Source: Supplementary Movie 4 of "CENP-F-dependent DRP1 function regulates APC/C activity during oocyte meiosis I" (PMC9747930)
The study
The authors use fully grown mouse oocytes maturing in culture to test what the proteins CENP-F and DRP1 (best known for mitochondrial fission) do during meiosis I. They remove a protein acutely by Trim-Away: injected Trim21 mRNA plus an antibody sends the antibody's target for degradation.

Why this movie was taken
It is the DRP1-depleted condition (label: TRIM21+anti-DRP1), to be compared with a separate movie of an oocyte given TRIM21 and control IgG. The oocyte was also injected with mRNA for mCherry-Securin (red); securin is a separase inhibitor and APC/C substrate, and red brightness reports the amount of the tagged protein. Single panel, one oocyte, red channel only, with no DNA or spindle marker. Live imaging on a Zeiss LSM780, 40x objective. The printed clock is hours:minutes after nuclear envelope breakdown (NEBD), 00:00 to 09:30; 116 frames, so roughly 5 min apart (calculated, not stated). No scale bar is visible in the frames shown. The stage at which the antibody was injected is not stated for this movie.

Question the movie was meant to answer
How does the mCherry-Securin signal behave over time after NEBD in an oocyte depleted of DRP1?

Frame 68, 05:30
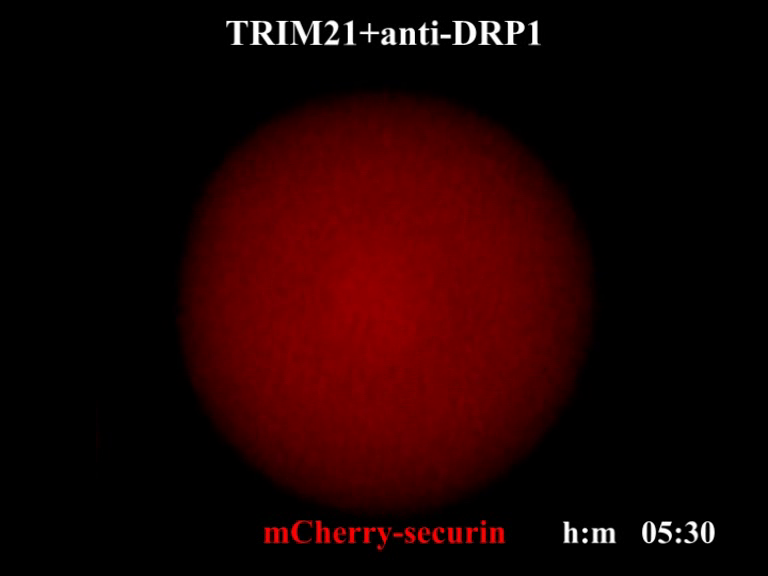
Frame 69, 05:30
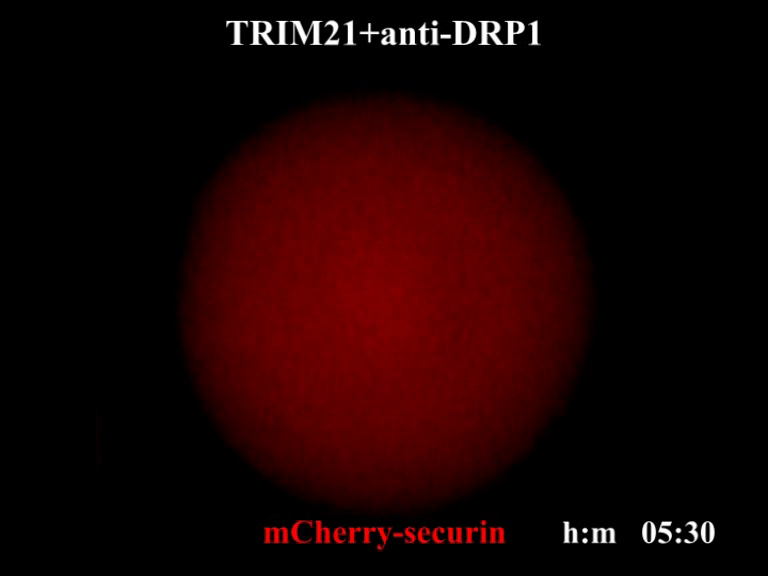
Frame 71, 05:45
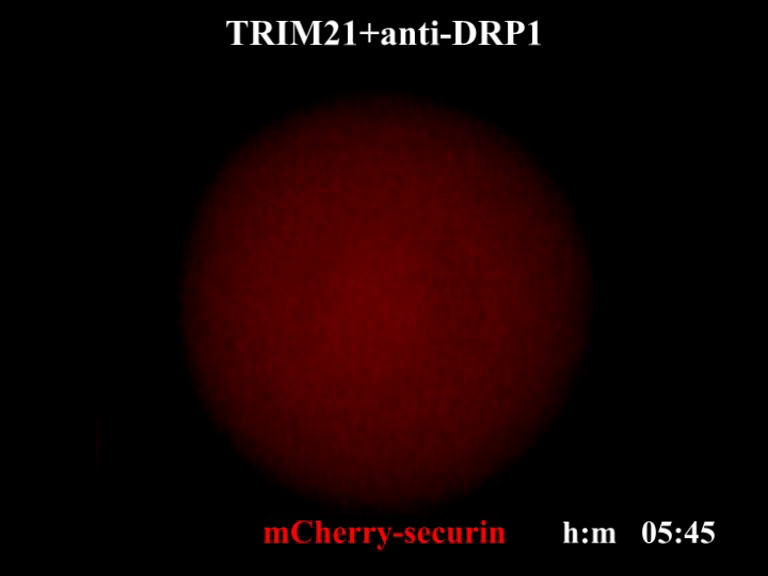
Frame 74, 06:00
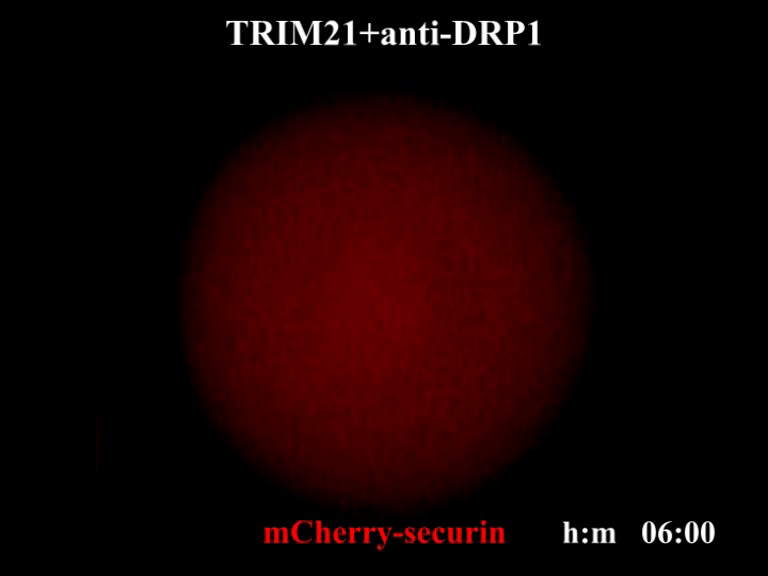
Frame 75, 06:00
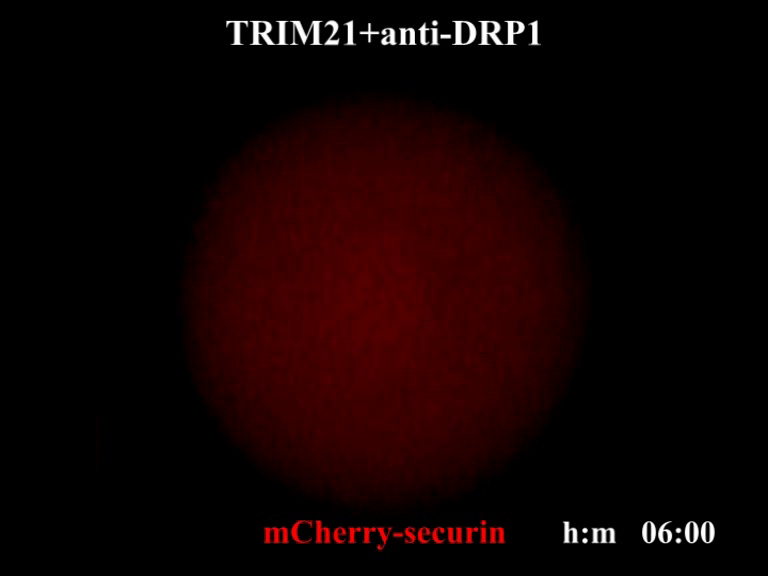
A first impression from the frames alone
The DRP1-depleted oocyte starts and finishes securin loss early, about 1.5 to 2 hours ahead of the IgG oocyte. In these frames mCherry-Securin peaks around 04:45-05:00, is falling by 05:30, is at about half of its peak at 06:00 and reaches its floor by 07:15. According to the notes, the TRIM21+IgG oocyte is still accumulating securin at 05:30-06:00 and reaches its floor near 08:30. The fall has a similar shape and depth in both, so timing differs more than destruction capacity. Removing a mitochondrial fission protein might be expected to slow or block meiosis through poor ATP supply or organelle clumping, so an earlier fall is the unexpected direction. Inference: DRP1 may help delay APC/C-Cdc20, through kinetochores or the checkpoint, through spindle assembly rate, or through metabolism. Alternatives are oocyte-to-oocyte variation, a mis-set NEBD zero, or reporter dose.

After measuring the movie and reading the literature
Without DRP1, egg cells destroy securin earlier
A mouse egg cell stripped of the protein DRP1 destroyed the division brake securin about one and a half to two hours earlier than a control cell, which is real but is already the main published result of the source paper.

Securin restrains separase until the anaphase-promoting complex destroys it. What has not been tested comes first: I found no rescue with antibody-resistant DRP1 in the text and figures examined, the Methods name one Trim-Away antibody, the movie has no independent NEBD marker, and I did not open the IgG nocodazole movie. The movies show timing; they cannot show cause.

The timing is clear. In the one depleted oocyte with a securin reporter, securin peaks at 04:45, is half lost at 06:00 and reaches its floor at 07:15. The IgG oocyte peaks at 06:45, is half lost at about 07:38 and reaches its floor at 08:45; a second control, from the mRNA series, is equally late. Two further measures and three readings of the clock keep the half-loss advance at 1.6-1.9 h. The fall takes about an hour in both, so its timing changes, not its speed.

The movie is imperfect: about 39 time points 15 min apart, repeated to fill 116 frames; a 5-10 min slip between picture and clock; stretched contrast. None is large enough to make the difference.

Cyclin B1 gives a second depleted/IgG pair: half-loss at 5.34 h against 6.54 h on the printed clocks. The IgG clock may lag by half an hour, which would hide part of the advance. Securin also falls in a depleted oocyte in nocodazole, but slowly and only to 0.57 of its peak.

The paper already reports this as its headline, citing this movie and plotting three oocytes per group in Fig 5g. It adds early polar bodies in over 100 oocytes per group and loss of MAD1 and MAD2, the opposite effect with extra DRP1 and reversal by blocking APC/C. Not everything points one way: BUB1 and BUBR1 are unchanged, and a single depleted example in Supplementary Fig 10c looks undivided at 7.5 h. ATP is unchanged at 6 h, which weakens a metabolic account, though the authors leave a brief mitochondrial fault open.

I infer early APC/C release through a weakened checkpoint (about 75%); direct braking of APC2 is less certain (about 40%). I therefore call the first reader's mechanism partly supported, though the observation is confirmed. The nearest independent result is early securin loss after Mps1 inhibition (PMC8280194). Nothing biological is left as new.

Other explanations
(a) Oocyte variation. For: one oocyte per movie, n=3 in Fig 5g. Against: plotted means separate by about 1.5-2 h, cyclin B1 agrees, polar body timing agrees in over 100 oocytes per group. 5%.
(b) Wrong NEBD zero. For: no envelope marker; Movie 1's first picture change (frame 2) precedes its first clock change (frame 6), so its clock may run half an hour behind, unlike Movie 2 (both frame 2). Against: that offset shrinks the cyclin difference (trough gap 1.5 h printed, 2.0 h by picture order and in Fig 5f). Fixed-time blots and polar body scoring agree, but they share the NEBD reference. 3%.
(c) Reporter dose or display. For: stretched contrast; both mCherry-Trim21 and cMyc-Trim21 were made and the tag used here is not stated, so some red could be Trim21. Against: alike displayed starts (55, 53); endogenous securin is lower at 6 h (Fig 5a); scaling moves no peak time; excess reporter delays division (PMC2082075). 2%.
(d) Mitochondrial or metabolic route. For: authors do not exclude a brief fault. Against: ATP per oocyte unchanged at 6 h (P=0.91, n=72 and 62; Supp Fig 10e). 7%.
(e) Antibody off-target. For: one Trim-Away antibody. Against: Drp1 mRNA gives the opposite effect. 8%.

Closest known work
PMC9747930 (source, opened): the same finding, same movies, plotted in Fig 5g. Nothing is left as new.
PMC8280194 (opened): reversine (Mps1 inhibition) makes securin loss start about 30 min after drug addition in mouse oocytes; in nocodazole, securin declines slowly from about 13 h even in otherwise normal oocytes. Same direction; known checkpoint kinase, not DRP1.
PMC2082075 (opened): one lost Mad2 allele advances polar bodies by 33 min, with no securin difference found. Same direction, smaller, other gene.
PMC7409671 (opened): Mdivi-1 in pig oocytes lowers polar body rate with mitochondrial damage. Opposite outcome, drug at 300 micromolar, no securin timing.
PMC5454377 (search result only): Mps1 inhibition during MI exit lowers securin.

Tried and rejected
Bleaching, saturation and drift as the cause of the fall: rejected. Clock/picture slippage as the cause of the advance: 5-10 min, and no reading of the clock closes the gap. Faster destruction: no, 1.08 h against 0.88 h. Steeper rise in the depleted oocyte (0.35 against 0.23 start-units/h): not used, because contrast is stretched and Fig 5g rises overlap. First automatic cyclin values in a check were wrong (they took the late re-accumulation and a dark last frame); redone in checks. A check timed Movie 1 one step ahead of its printed clock; a check gives printed times.
Measurements against the reading: cyclin advance is smaller (1.2 h printed at half-loss); nocodazole fall partial; BUB1/BUBR1 unchanged; the example depleted oocyte in Supp Fig 10c shows at 7.5 h, by eye, one chromosome group and no clear polar body, although securin should be gone by then. This is one picked image and Fig 4f-g counts whole groups, but it does not illustrate early anaphase.

